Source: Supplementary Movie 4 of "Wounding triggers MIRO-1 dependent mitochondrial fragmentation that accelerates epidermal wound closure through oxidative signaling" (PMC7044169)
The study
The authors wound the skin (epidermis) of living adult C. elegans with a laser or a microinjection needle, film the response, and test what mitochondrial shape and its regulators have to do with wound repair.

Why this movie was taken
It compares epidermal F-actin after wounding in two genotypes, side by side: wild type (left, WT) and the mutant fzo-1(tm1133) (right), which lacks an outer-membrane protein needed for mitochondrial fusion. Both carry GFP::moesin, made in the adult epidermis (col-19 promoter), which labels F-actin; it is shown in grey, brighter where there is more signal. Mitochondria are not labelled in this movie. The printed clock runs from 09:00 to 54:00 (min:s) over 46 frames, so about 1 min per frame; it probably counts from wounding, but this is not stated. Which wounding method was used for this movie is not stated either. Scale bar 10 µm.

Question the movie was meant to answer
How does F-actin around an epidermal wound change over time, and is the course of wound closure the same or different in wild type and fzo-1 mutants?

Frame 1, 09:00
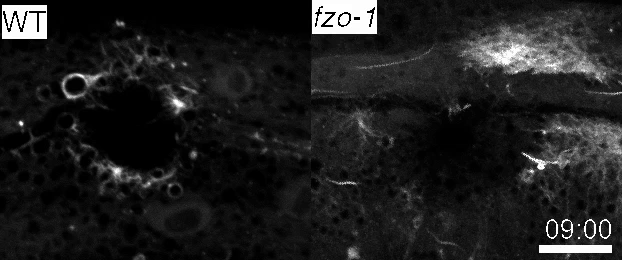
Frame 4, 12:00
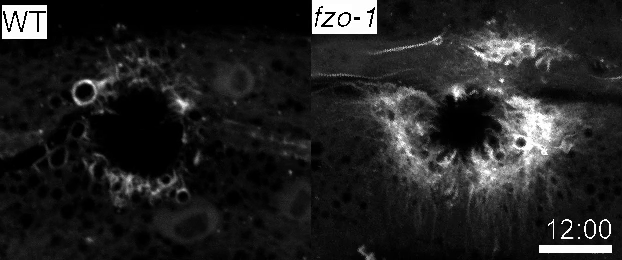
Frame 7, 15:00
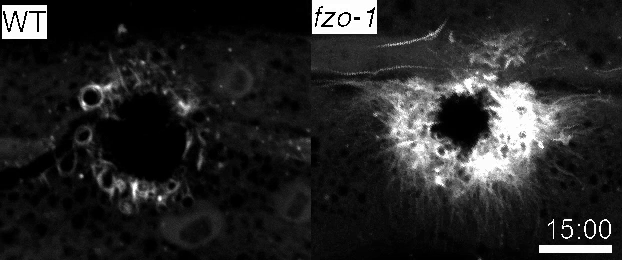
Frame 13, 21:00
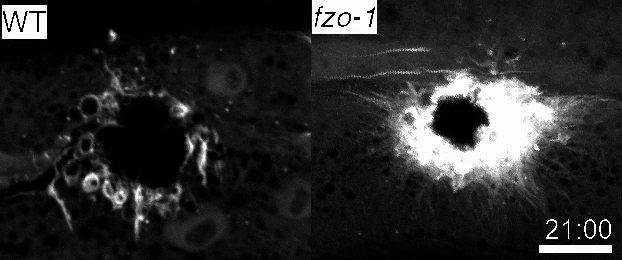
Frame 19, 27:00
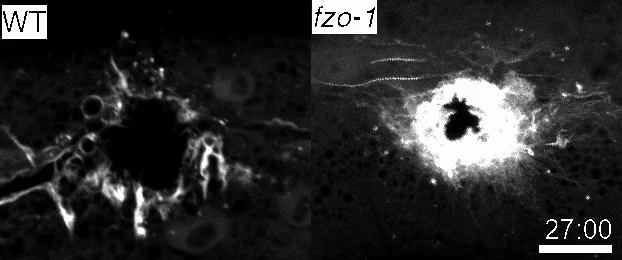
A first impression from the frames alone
A long-lived actin body acts as a natural landmark: tissue creeps slowly toward the wound while the early actin relocation is much faster. Seen: a distinctive streak with a round end can be followed almost throughout. By eye its bulb lies about 12 µm from the wound centre at 10:00, 11 µm at 15:00-21:00, 9-9.5 µm near 32:00 and 7.5-8 µm at 50:00-54:00. Up to 15:00 it approaches by only about 1 µm, while the actin-poor gap narrows from roughly 14-16 to 8 µm across and the distant meshwork fades. Inference: bulk inward flow at this place is too slow to explain early collar building, which would favour local assembly plus outer disassembly. The body keeps approaching after the opening stalls, so surrounding tissue may still be contracting, a process separate from margin advance. The notes left flow versus turnover unresolved, and this landmark could address it. Limits: one landmark, an off-centre closing hole, and the body could itself move along the cortex.

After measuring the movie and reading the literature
Actin closes wound faster than landmarks move
In one wounded fzo-1 worm the bright actin front moved about 3 µm inward in three minutes past dark landmarks that hardly moved, and one small actin body later crept about 3 µm inward past neighbours that stayed put.

No actin was bleached or photoconverted here, so assembly and disassembly are inferred, and the one test of a link between the body and the collar came out negative. Everything below rests on one fzo-1 wound, one body and one wild-type comparison wound.

After a skin wound in C. elegans, F-actin gathers into a collar that narrows the opening. Either existing actin is hauled inward, or new actin forms at the inner side and is lost outside. The first reader proposed that one odd actin body could help decide.

The body is real and traceable in 46 of 46 frames, least certainly at frame 3. Its distance to the hole falls from 11.6 to 8.1 µm. In a tissue frame built from distant texture, the body itself moves 3.4 µm inward while the hole centre moves 0.3 µm toward it. The main proposed refutation fails.

The early observation holds and extends beyond one object. Between 11:00 and 14:00, 42 of 42 trackable dark voids were slower than the local actin front: median 0.13 against 2.74 µm. The front overtook 11 of them. Later, as it slowed, 6 of 45 voids were not slower. Average convergence is at most 0.3 µm by 15:00. In wild-type Movie 3 the hole shrinks from 3.3 to 0.56 µm radius while mitochondria shift inward 0.26-0.53 µm. Local assembly is the best inference, but landmarks may lie below a moving cortex.

The late claim does not hold as worded. Surrounding tissue does not creep with the body: from 21:00 to 42:00 the body moves 1.86 µm and its neighbours 0.06 µm, and the gap to the stellate actin body widens from 4.3 to 6.6 µm. So the body is not a tissue landmark. It may be tied to the shrinking collar, but step-by-step changes do not correlate (r=0.08); motion of its own is about as likely.

The source paper plots end-point ring diameters and tracks no landmarks. The early conclusion is expected: PMC7043892, in the same tissue, reports stable pre-existing filaments, wave-like recruitment and fast and slow closure, favouring branched polymerisation. What is new is a counted displacement comparison and one unexplained slipping body. Bleached stripes in GFP::moesin with a cuticle marker, over several wounds, would settle it.

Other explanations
1. Off-centre closing of the hole: rejected as main cause (0.3 µm against 3.4 µm).
2. Tissue-wide contraction carries the bulb: about 10%. Neighbours 0.06-0.43 µm, stellate 0.6 µm. In favour: right and left sectors both shift about -0.4 µm in 43:00-51:00, possibly small convergence or the body relaxing after a jump.
3. The body moves by itself, changes shape, or is a membrane vesicle or fold: about 40%; one object cannot separate this from collar linkage.
4. Cortical actin flows over stationary deeper organelles in the early phase: about 25%. Partly countered because the actin-positive bulb also lags the front.
5. Focus change, brightening or saturation moves the apparent front: contributes (frame 1 dim, collar saturated from about frame 9). One void is passed at 30%, 50% and absolute thresholds; the 42-void count used 50% of maximum only.
6. Identity swap of the bulb near frame 3: unlikely; position is continuous in the tissue frame.

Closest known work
Nearest, opened: PMC7043892 (Taffoni 2020). Same tissue, wild type: pre-existing actin filaments appear stable while actin is recruited 'as a wave' in 2-4 min; closure has fast and slow phases; SNF-12 movement is 'not simply a reflection of cytoplasmic flow'; authors favour branched polymerisation and cite frog treadmilling. Left as new here: counted landmark displacement against the front in one fzo-1 wound, mitochondria displacement in one wild-type wound, and one slipping body.
PMC7855202 (opened): review; Cdc42/Arp2/3 polymerisation, no purse string, myosin negative.
PMC9497110 (opened): review; frog inner assembly and outer disassembly; Drosophila cortical flow; worm closure myosin-independent.
PMC9564287 (abstract only): Dictyostelium wound actin assembles de novo independently of cortical flow.
PMC7044169 (source, opened).

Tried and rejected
Raw-coordinate tracking (worm jumps dominate). Lower-right registration patch contaminated by the clock and scale bar. Affine tissue frame showed 5-7% apparent strain arising around a jump; I judged it shear and used rigid. In the affine frame up to about 0.5 µm of the hole shift by 33:00 is toward the bulb, and the bulb's own motion agrees, but its output was cut off after frame 25. Early left-sector pathlines had too few points; the void count replaced them. Bulb against collar edge differences: no correlation. Wild-type panel thresholding leaked in early frames.
Measurements against my reading: 6 of 45 voids not slower than the front at 12:00-15:00; single voids inward by up to 1.1 µm; five inner voids moved a median 0.39 µm at 10:00-14:00; neighbours 0.43 µm at 30:00-51:00; cumulative inward motion 0.5 µm at 8.5-10.5 µm radius. The void count keeps only spots still visible at the end and may count close neighbours twice.

